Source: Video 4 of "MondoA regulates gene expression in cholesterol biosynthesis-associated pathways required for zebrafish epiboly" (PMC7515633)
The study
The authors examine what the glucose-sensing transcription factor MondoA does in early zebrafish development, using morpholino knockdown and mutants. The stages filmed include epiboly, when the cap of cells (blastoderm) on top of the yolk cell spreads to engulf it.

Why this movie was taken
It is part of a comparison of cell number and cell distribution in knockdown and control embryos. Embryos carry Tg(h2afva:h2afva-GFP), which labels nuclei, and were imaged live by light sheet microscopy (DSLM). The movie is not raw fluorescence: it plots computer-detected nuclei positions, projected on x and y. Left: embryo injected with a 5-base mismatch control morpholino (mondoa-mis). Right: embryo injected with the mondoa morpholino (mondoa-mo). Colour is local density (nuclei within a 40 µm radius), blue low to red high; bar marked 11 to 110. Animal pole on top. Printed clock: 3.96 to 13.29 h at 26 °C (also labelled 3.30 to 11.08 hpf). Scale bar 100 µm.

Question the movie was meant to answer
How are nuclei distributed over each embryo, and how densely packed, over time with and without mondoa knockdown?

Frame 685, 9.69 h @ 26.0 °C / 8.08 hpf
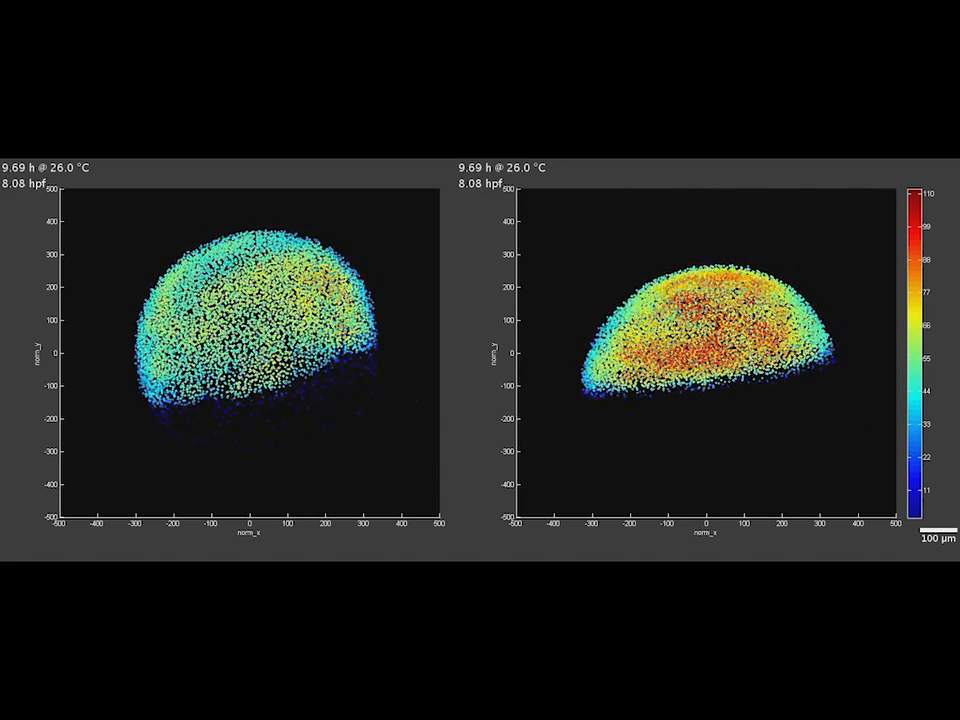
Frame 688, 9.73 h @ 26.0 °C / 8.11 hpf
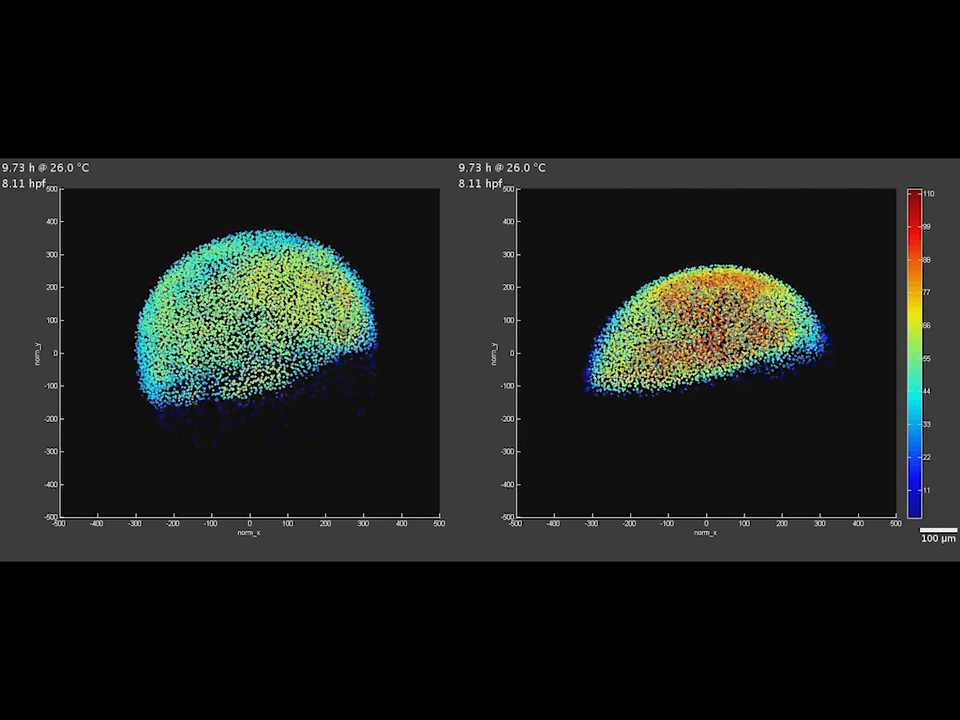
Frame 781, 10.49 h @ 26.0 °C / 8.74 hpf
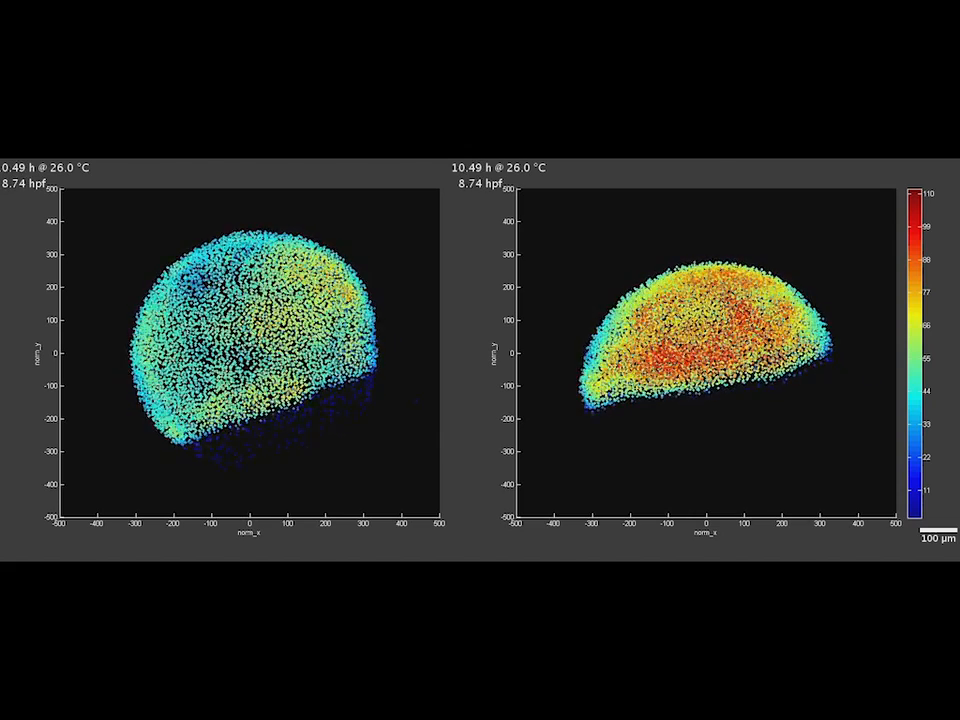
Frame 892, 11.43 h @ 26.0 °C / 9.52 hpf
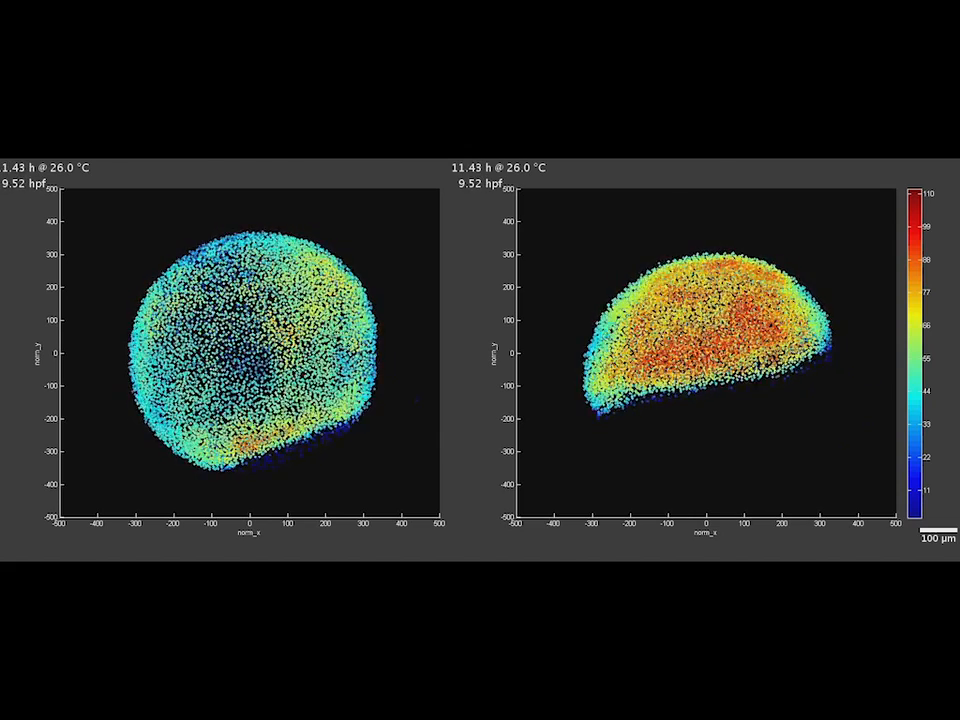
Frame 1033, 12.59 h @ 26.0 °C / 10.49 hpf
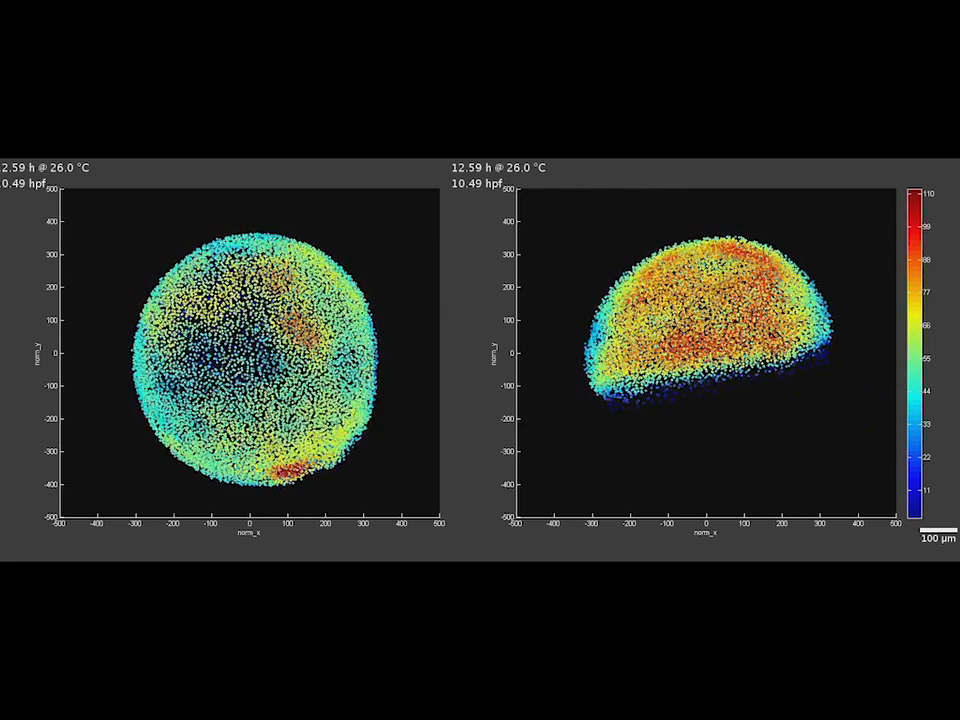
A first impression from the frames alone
The knockdown stalls just past the equator, after spreading as far as the control until about 8 hpf. Seen: the knockdown covers as much as or more than the control until both reach about 62%. It then gains only a little more and recedes, while the control moves on to closure. Known: past the equator the margin must shorten, and yolk-cell actomyosin can drive later epiboly by ring constriction and flow-friction. Inference: the position could mark a mechanical change of phase, so MondoA loss might spare early spreading but fail when the ring has to constrict or when a thick deep-cell mass has to follow it. A timed failure at about 8 hpf would look the same in one embryo.

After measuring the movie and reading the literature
Knockdown embryo already lags before the equator
The one fish embryo lacking MondoA in this movie seems to keep pace with its control until about 8 hours largely because its cells sit lower on the plot; measured from its own top it spreads more slowly from about 5.6 hours and ends near halfway.

In epiboly the blastoderm domes, thins and spreads over the yolk. The first reader saw the MondoA knockdown keep up with the control until about 8 hpf, then stall past the equator, and inferred that only the late, ring-driven phase fails. The key test of that inference, many live morphants followed from sphere stage, could not be run: this movie has one embryo per condition and shows no actomyosin.

In plot coordinates the picture is there. The control margin stays above the knockdown's until about 8 hpf, and the knockdown's dense margin turns back near 9 hpf. With all nuclei counted, the recession nearly vanishes.

But embryos were centred by hand, and the knockdown's dome top sits 30 units lower at 3.5 hpf and 107 lower at 8 hpf, although raw Video 2 shows eggs of equal height. Measured from its own animal pole, coverage is equal at 5 hpf (35 and 34%), parts at 5.6-5.9 hpf, and is 60 against 46% at 8 hpf. The knockdown advances at about 30 µm/h, half the control's rate, before 8 hpf. Margin height alone also gives a slower advance, 60-70% of control. The sharpest change at 8 hpf is the control's acceleration.

Some measurements oppose this. Angular cover in Video 3 is near parity at about 8 hpf, though it depends on the same hand-set origin. By margin height the knockdown slows slightly after 8 hpf and reverses after 9. Its later gain from the animal pole reflects a rising, lengthening dome. Nuclear counts put it slightly ahead of the control early, so stages are not perfectly matched.

Video 1, an independent pair, shows the yolk dome rising from y=210 to 62 in the wild type but only 245 to 218 in the morphant. So 2 of 2 filmed morphants were slower before the equator, and normal early spreading was found in 0 of 1 independent embryos. The paper's fixed embryos agree: mean 38% (n=25) when controls were at 75%. Arrest position varies with dose, and is about 75% after yolk-only injection.

The nearest known result is the source paper itself. Camsap2a mutants and betty boop show what later or position-locked failure looks like; cofilin knockdown resembles MondoA more. Fig 6 and several supplements were not opened as images because the call limit was reached. What remains is one embryo's time course and an untested possibility of an added late defect.

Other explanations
1. Mechanical failure at the equator with early spreading spared (the reader's inference): 0.04. For: end position near 50%, margin stops near 9 hpf. Against: slower from 5-6.5 hpf, poor doming in Video 1, 38% group mean lies before the equator, arrest position varies with dose (Fig 2A) and is about 75% after yolk-only injection (9 of 9).
2. Early slowness plus an extra late constriction defect: 0.11. For: the control accelerates to about 155 µm/h at 8-9 hpf, the knockdown does not (35-42), and its margin height reverses after 9 hpf. Against: nothing direct; untested, no ring data. EVL nuclei lie vegetal to the deep margin, read by the authors as continuing EVL epiboly.
3. Timed halt near 8-9 hpf or general delay: 0.05. Against: nuclei number keeps up until about 11 h (Fig 3A); internalisation and cell speed reported normal. Place and time of arrest cannot be separated in one embryo.

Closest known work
PMC7515633 (source; opened): same delay and arrest; the corrected observation is this result, and only the time course from one embryo pair is added.
PMC12912265, camsap2a (opened): initiation largely unaffected, delay clearest after shield, weak yolk actomyosin band - the phenotype the reader inferred; here slowness precedes the equator and no ring data exist.
PMC3008747, cofilin 1 (opened): dose-dependent deep-layer delay and arrest, EVL spared - same pattern, other gene.
PMC2652113, betty boop/MAPKAPK2 (opened): normal until 50%, then the margin constricts and the yolk bursts - a truly position-locked failure, different in form.
PMC8585776, Rab5ab (abstract opening only).

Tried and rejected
Solid-angle coverage from Video 3: sparse dots leave gaps and the value depends on the manual origin; it went against my reading at about 8 hpf (near parity) and did not reproduce 62%. Automatic yolk-apex finder on Video 1 failed for the morphant and at some wild-type frames; replaced by a dark-band finder that agrees with the eye. Dense-cell cut-offs fail before about 4.5 hpf. Video 1 repeats frames, so only same-frame comparison is used. First contrast stretch of the yolk outline saturated, redone; late yolk bottom leaves the frame, so late coverage is approximate.

